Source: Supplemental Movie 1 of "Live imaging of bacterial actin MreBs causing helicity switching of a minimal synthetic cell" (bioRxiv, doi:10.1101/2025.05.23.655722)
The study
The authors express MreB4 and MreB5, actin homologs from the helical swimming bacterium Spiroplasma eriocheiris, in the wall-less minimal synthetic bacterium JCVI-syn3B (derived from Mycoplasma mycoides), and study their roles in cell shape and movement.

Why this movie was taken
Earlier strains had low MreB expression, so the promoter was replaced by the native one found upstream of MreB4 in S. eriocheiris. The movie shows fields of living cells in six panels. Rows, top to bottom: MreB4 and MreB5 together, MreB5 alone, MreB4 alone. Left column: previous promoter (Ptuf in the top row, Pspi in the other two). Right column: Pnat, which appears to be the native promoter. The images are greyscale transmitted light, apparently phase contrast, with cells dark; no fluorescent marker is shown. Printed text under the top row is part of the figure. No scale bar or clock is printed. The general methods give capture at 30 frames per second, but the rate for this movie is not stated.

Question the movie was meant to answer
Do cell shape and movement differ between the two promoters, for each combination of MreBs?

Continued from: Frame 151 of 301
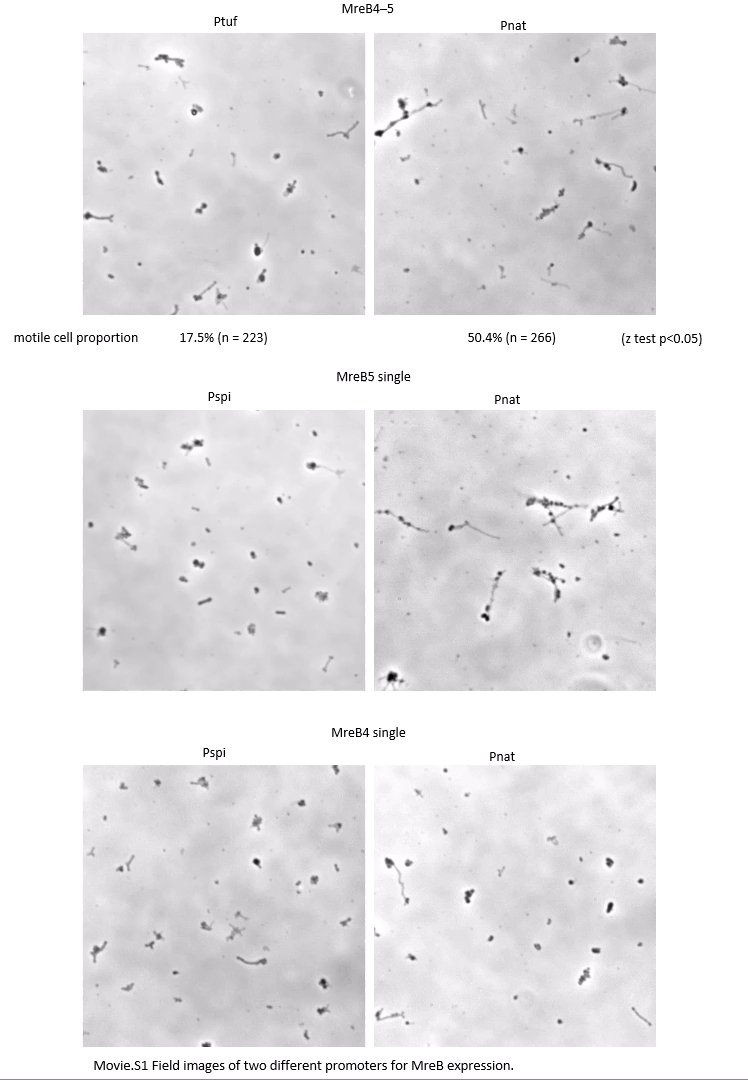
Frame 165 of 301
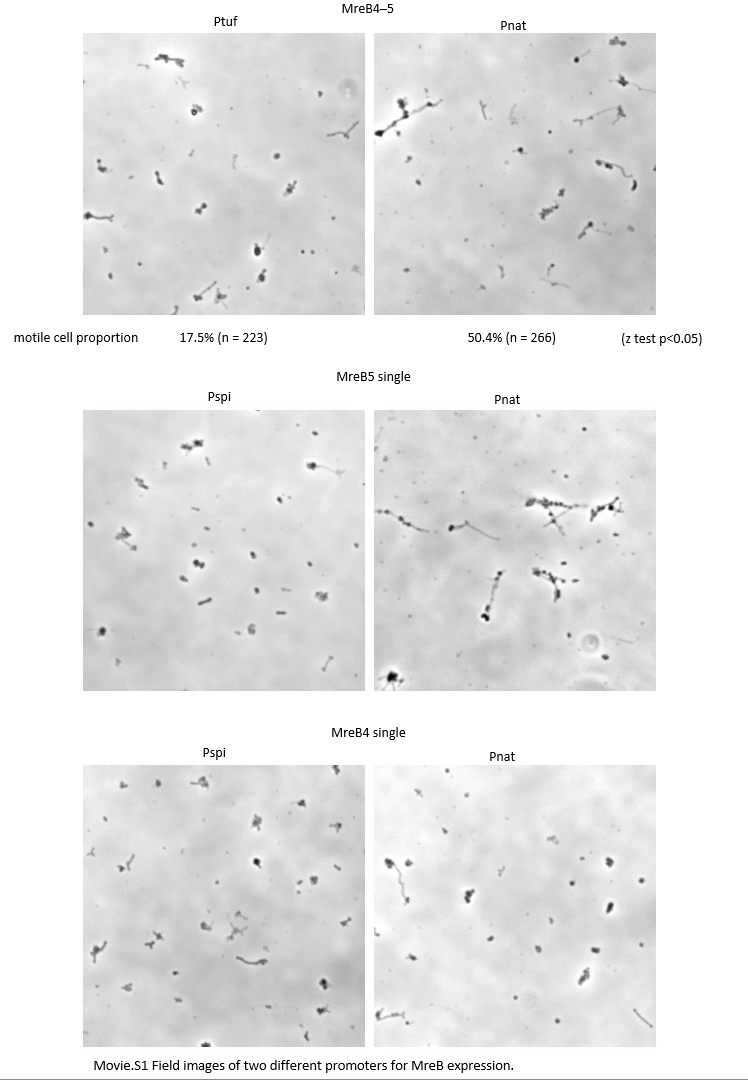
Cells with both MreBs make the interval's main event under Pnat: the small slender cell that had drawn near its faint neighbour now reaches it, so the two touch or cross. Contact needs no attraction, since a loose cell held near the glass would meet a neighbour by diffusion or slow swimming alike, and overlap at different depths would look the same. Near the field edge, the long slender cell had lain nearly straight, but its shaft now bows into a shallow arch while both ends stay roughly where they were, and its free strand swings farther from the shaft. A bow between near-stationary ends is hard to get by turning a rigid rod and would fit MreB filaments changing curvature along the body, though thermal bending remains possible. The thick cell or cluster extends its free limb and folds it under again. Under Ptuf, the slender cell that had looked short and upright lengthens into a hook, supporting a partly end-on view before.

With MreB5 alone, a short Pspi rod swings flatter without bending. The MreB5 Pnat and MreB4 fields repeat earlier frames.

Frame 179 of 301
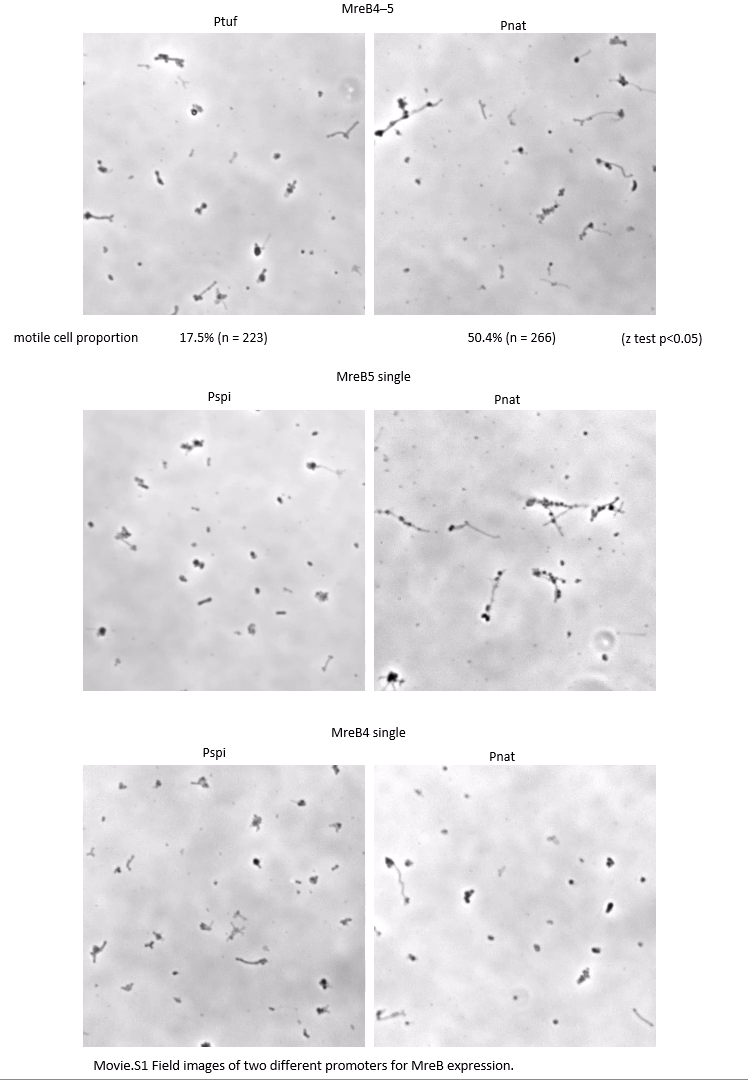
Cells with both MreBs under Pnat keep reshaping. The thick cell or cluster first gathers, then draws out into a narrower, stepped, oblique form as its free limb unfolds. Above it, the slender cell that had reached its faint neighbour bends sharply against it, so the pair together outline a dark hook. A bend in the moving partner while the other stays put could be MreB-driven or simply a flexible cell deforming against an obstacle. A neighbour with a dense end carries its thin process in a slightly flatter arch. Near the edge, the bowed cell stays curved while its free strand swings down across the shaft and then back alongside it, a wide reversal about a fixed base that suits rotation of an unattached part but does not exclude thermal swinging.

The MreB5 Pnat field and both MreB4 fields start over again at this frame. The shift of the ring together with its faint thread, and the change of a small forked MreB4 Pspi cell to a simple curve, are the jump back to the opening pose rather than flow or bending.

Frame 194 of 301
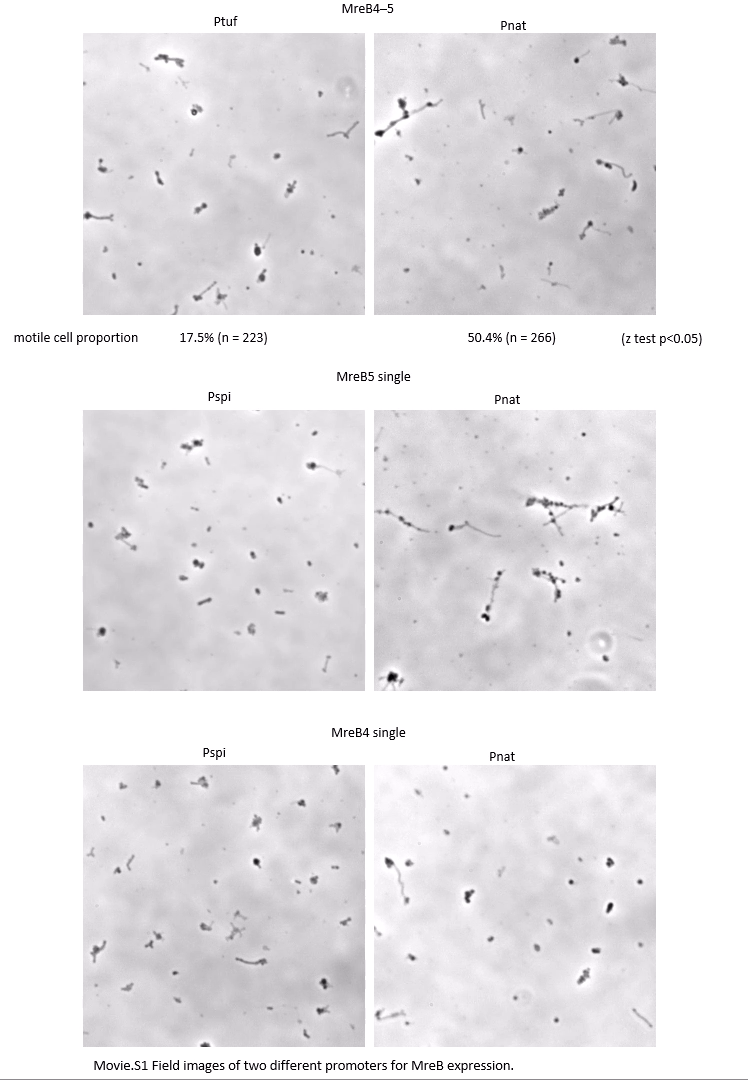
Cells with both MreBs under Pnat keep changing shape where they sit. The thick cell or cluster, recently drawn out and stepped, gathers, lets its limb out briefly, and ends as a broader oblique bar. Above it, the hooked pair of slender cells splays into a branched figure, with one arm swinging out to the side. The two remain distinct bodies in contact or overlap, so this is not a single cell growing a branch. The long bowed cell near the edge lies straighter, and its free strand moves off the shaft again while the dense end stays put. A swinging strand about a fixed base suits rotation or local curvature change driven by MreB filaments, though a soft tethered tail could also swing thermally. Apart from the splaying pair, no cell changes place. Under Ptuf, the two-bodied central cell merely becomes more continuous.

A loose MreB5 rod under Pspi swings flatter while staying straight. The MreB5 Pnat and MreB4 fields are on their third pass through the same frames.

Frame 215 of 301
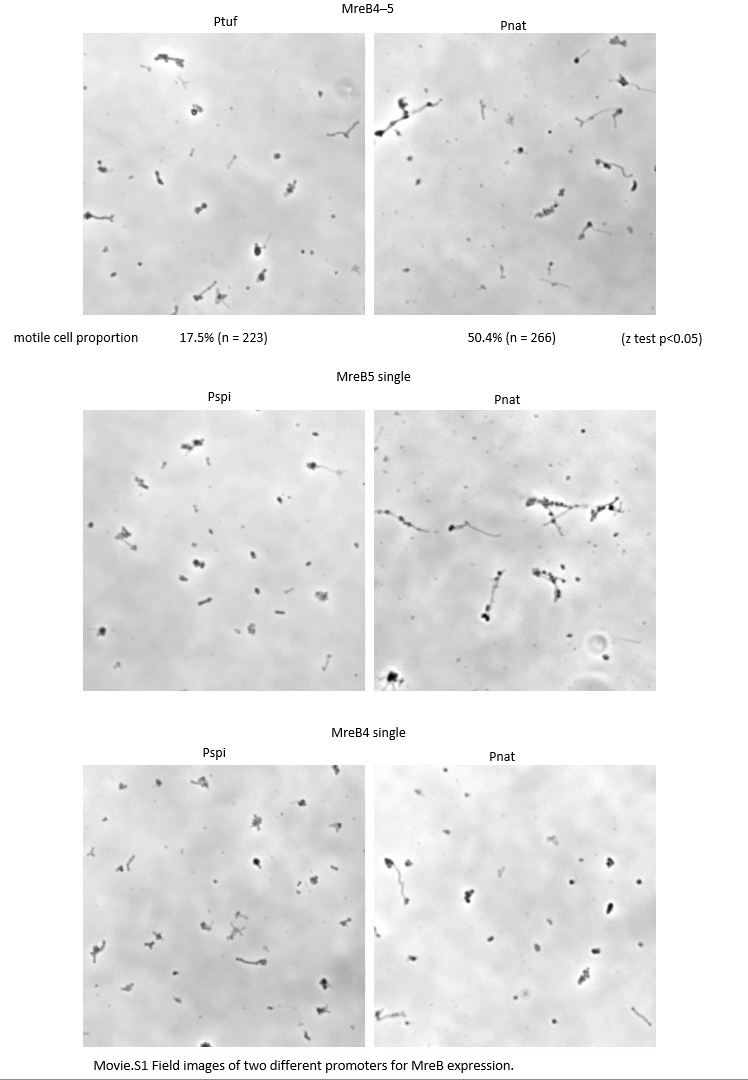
Cells with both MreBs under Pnat keep changing curvature in place. The long slender cell near the edge, which had straightened, bows into a shallow arch again while its ends stay close to where they were, and its free strand now hangs nearly straight across the line of the shaft. This recurrence fits MreB filaments switching curvature along the body, but a soft, tethered cell bending thermally could also return to similar shapes. The thick cell or cluster folds its free limb under, then unfolds it into a stepped curve, its lower part lying flatter and its upper end remaining near a small neighbouring body. The branched pair of slender cells above stays together while one arm sweeps out and is drawn in. None makes headway. Under Ptuf, one small slender cell shows a longer, wavier profile, perhaps by turning into the focal plane.

Under Pspi, a loose MreB5 rod tips to a new angle while staying straight. The MreB5 Pnat and MreB4 fields again repeat what they showed before, so their steadiness is not an independent observation.

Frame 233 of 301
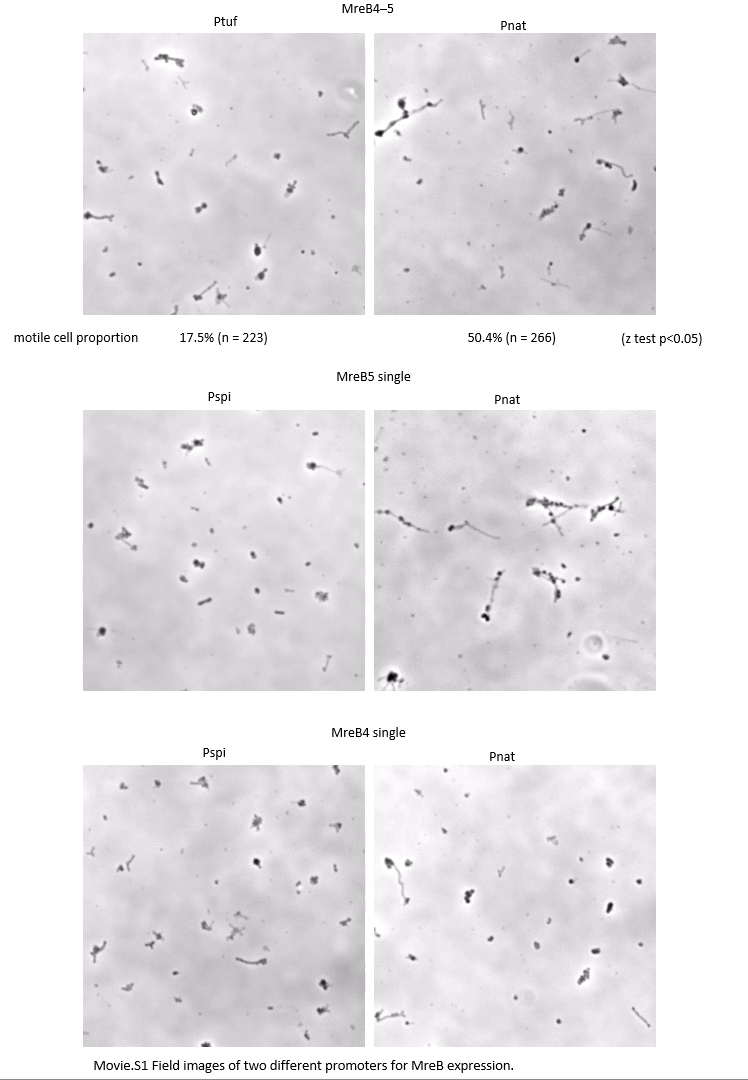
Cells with both MreBs under Pnat keep remodelling in place, and the thick cell or cluster passes through more than one pose. Its stepped form, with a flat lower part, is drawn up into a solid curved bar for much of the interval, and then a limb droops from its free end beside the otherwise unmoved body. Drawing in and letting out one end fits MreB filaments changing curvature or twist beneath the membrane, though a tethered limb tilting through focus could do the same. The long slender cell near the edge loses most of its bow and lies straighter again, so its bending is repeatedly reversible, as either filament switching or thermal flexing would allow. The branched pair of slender cells lines up into a single upright figure, one overlying or abutting the other. None makes headway, and Ptuf cells change little.

Under Pspi, the loose MreB5 rod swings back to nearly flat without bending. The MreB5 Pnat and MreB4 fields continue their repeat.

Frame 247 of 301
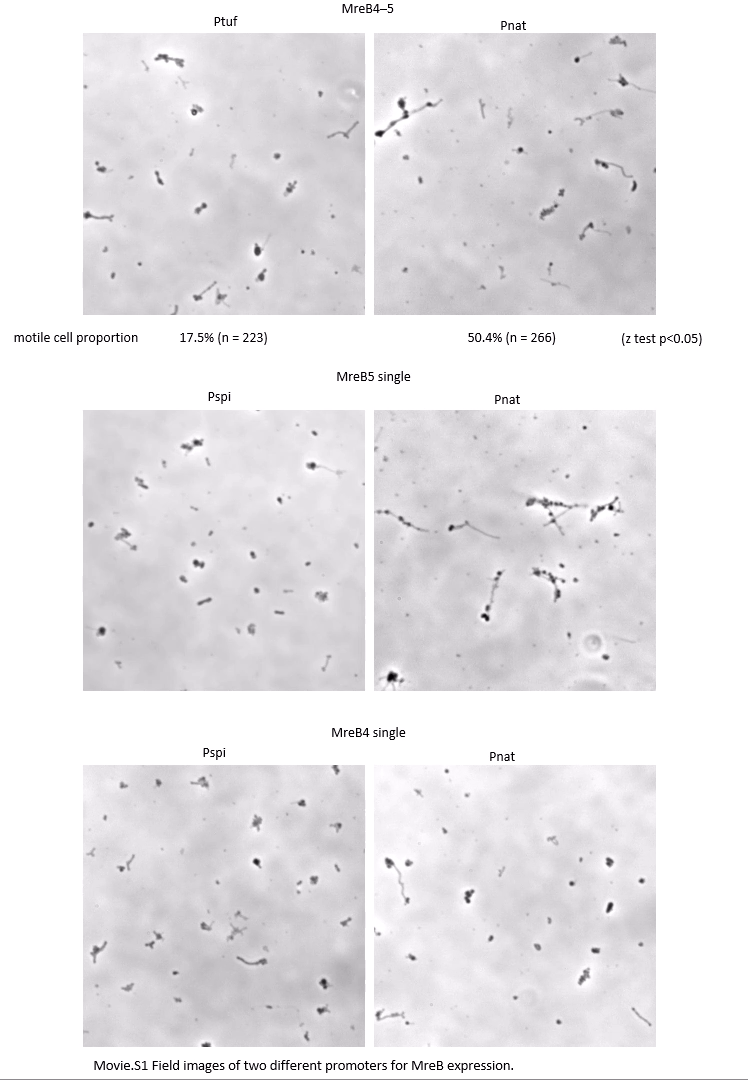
Cells with both MreBs under Pnat keep flexing in place. The thick cell or cluster lets its free limb hang, draws it in to a compact form, and lets it out again, ending close to where it began. Near the field edge, the free strand at the dense end of the long slender cell hangs straight, then swings under the dense end and is lost against it; the dense end itself stays where it was. Motion about a fixed base suits rotation of an unattached part, but thermal swinging would look alike. The neighbour with a dense end bends its thin process into a slightly sharper arch. The pair of slender cells above the cluster again throws one arm to the side and then lines up. None makes headway. Under Ptuf, one small slender cell looks shorter and more upright, probably by turning.

The MreB5 Pnat and MreB4 fields are still repeating. A faint, thin thread under MreB4 Pspi belongs to that repeat and stays faintly present throughout it, a reminder that slender forms are not confined to strains carrying MreB5.

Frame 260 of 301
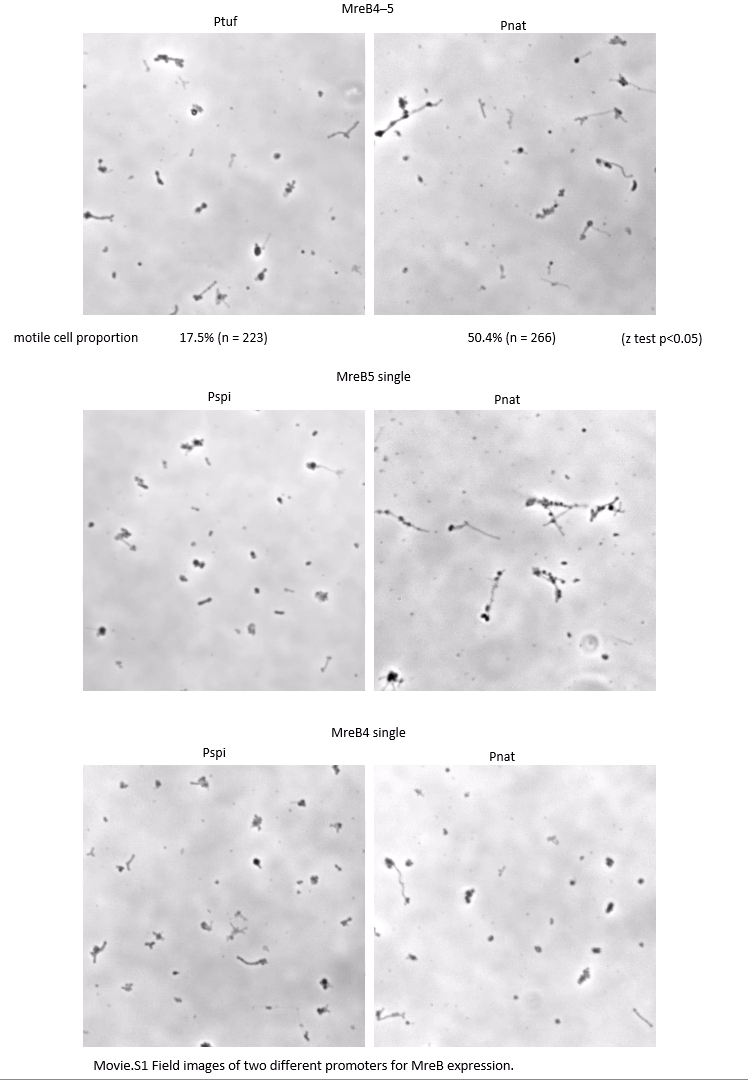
Cells with both MreBs under Pnat continue to reshape without net travel. The thick cell or cluster draws a bead away from its body on a thin limb, then carries the limb round to lie flatter, a form it has taken before. Near the field edge, the free strand comes out from behind the dense end on the far side from its shaft. Having hung across the shaft a short while earlier, it has now swung through most of a half-turn about its base, a larger range than its earlier swings. Rotation of an unattached part, as Spiroplasma-type swimmers show, would do this, but so would a freely hinged tail. The neighbour with a dense end relaxes its arched process into a straighter line while the body stays put. Ptuf cells change little.

The single-MreB strains are quiet. The loose MreB5 rod under Pspi tilts only slightly, and the MreB5 Pnat and MreB4 fields repeat frames already seen, including the faint MreB4 Pspi thread, which remains in view.

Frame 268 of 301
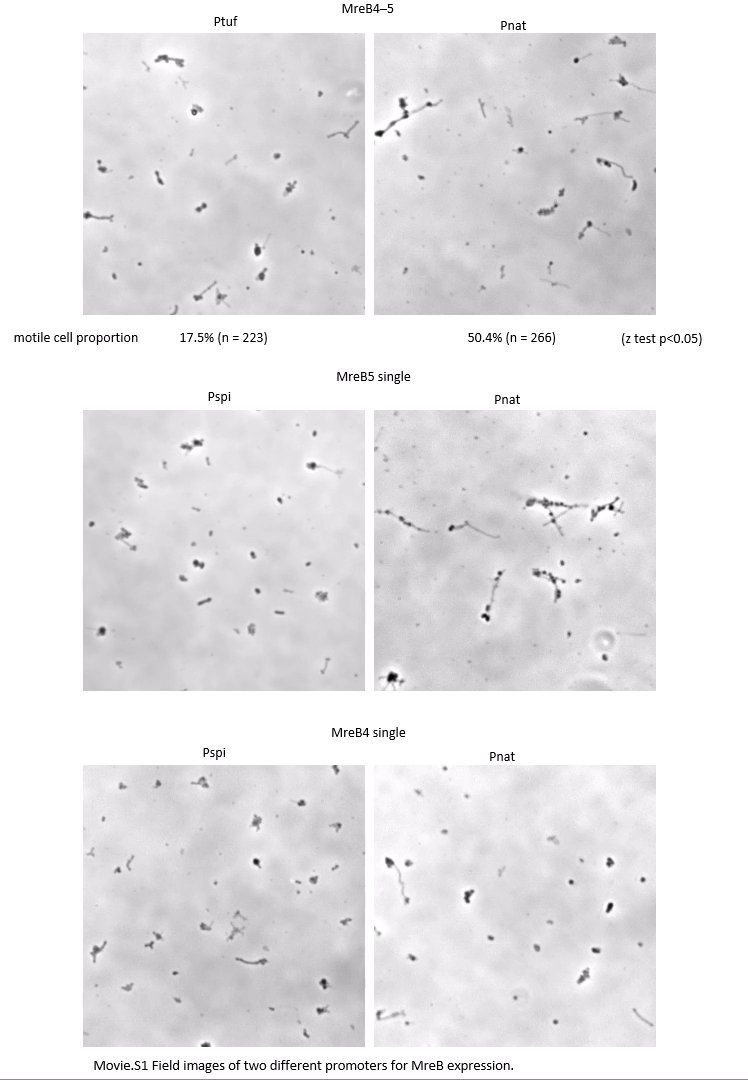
Cells with both MreBs under Pnat keep reshaping in place. The thick cell or cluster draws its extended limb back in and smooths from a jagged, stepped form into a hooked arc, a pose close to ones it has held before. This recurrence fits MreB filaments returning to a preferred curvature, although a tethered curved body rocking through focus would also revisit the same outlines. Near the edge, the free strand stays on the far side of its dense end, and the pair of slender cells above the cluster straightens into a longer upright line. The neighbour with a dense end changes only slightly, and none makes headway. Under Ptuf, the small slender cell goes from short and upright to longer and oblique, again most simply by rotating into the focal plane.

The MreB5 Pnat field and both MreB4 fields start over once more at this frame. The ring and straight thread jump together, and a forked MreB4 Pspi cell becomes a simple curve, only because the opening frame has returned; neither shows flow, swimming or bending.

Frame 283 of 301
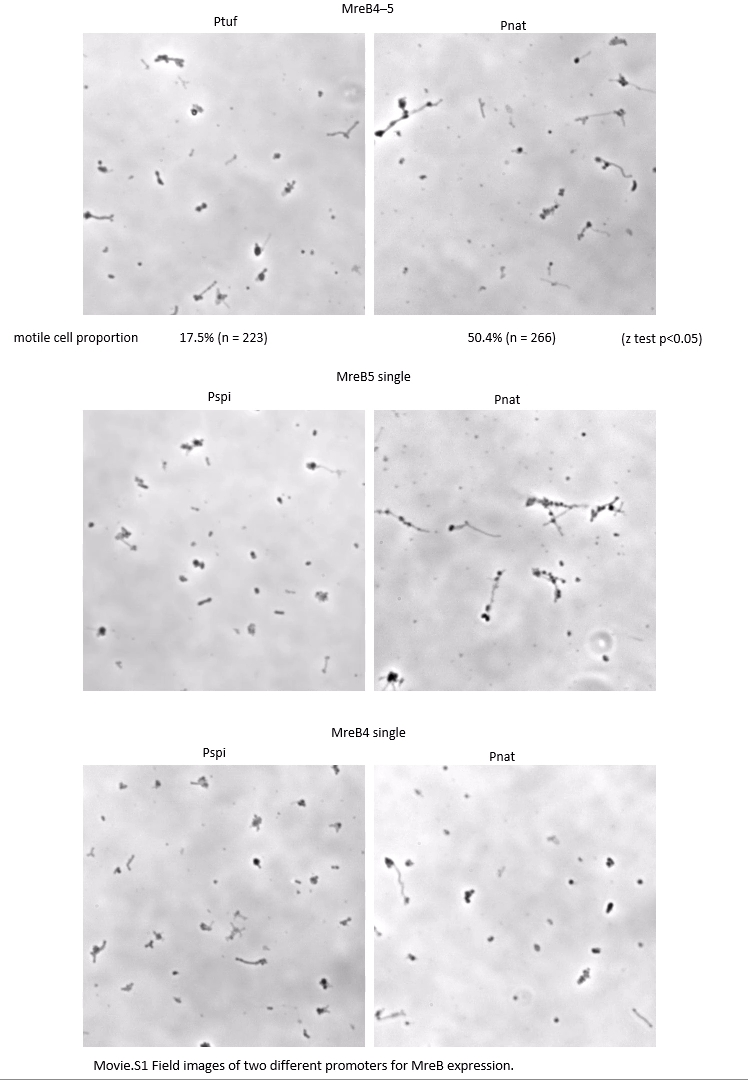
Cells with both MreBs under Pnat keep bending in place. Above the cluster, the two slender cells first lie end to end as one long line; then the outer one folds tightly on itself and a gap opens between them. Folding of one partner while the other holds its pose shows a flexible body bending on its own, which MreB filament switching could drive, although a loosely held cell tipping through focus could also look coiled. The thick cell or cluster changes pose repeatedly, tapering its free end and then folding it into a steeper, ragged body beside the same small neighbour. The slender curved cell near the edge again draws its free end back from the dense body, reopening a gap while its other end stays put. An elastic tail wagging thermally about a fixed base would also do this. None makes clear headway, and Ptuf cells change little.

The MreB5 Pnat and MreB4 fields repeat their opening frames for the fourth time.

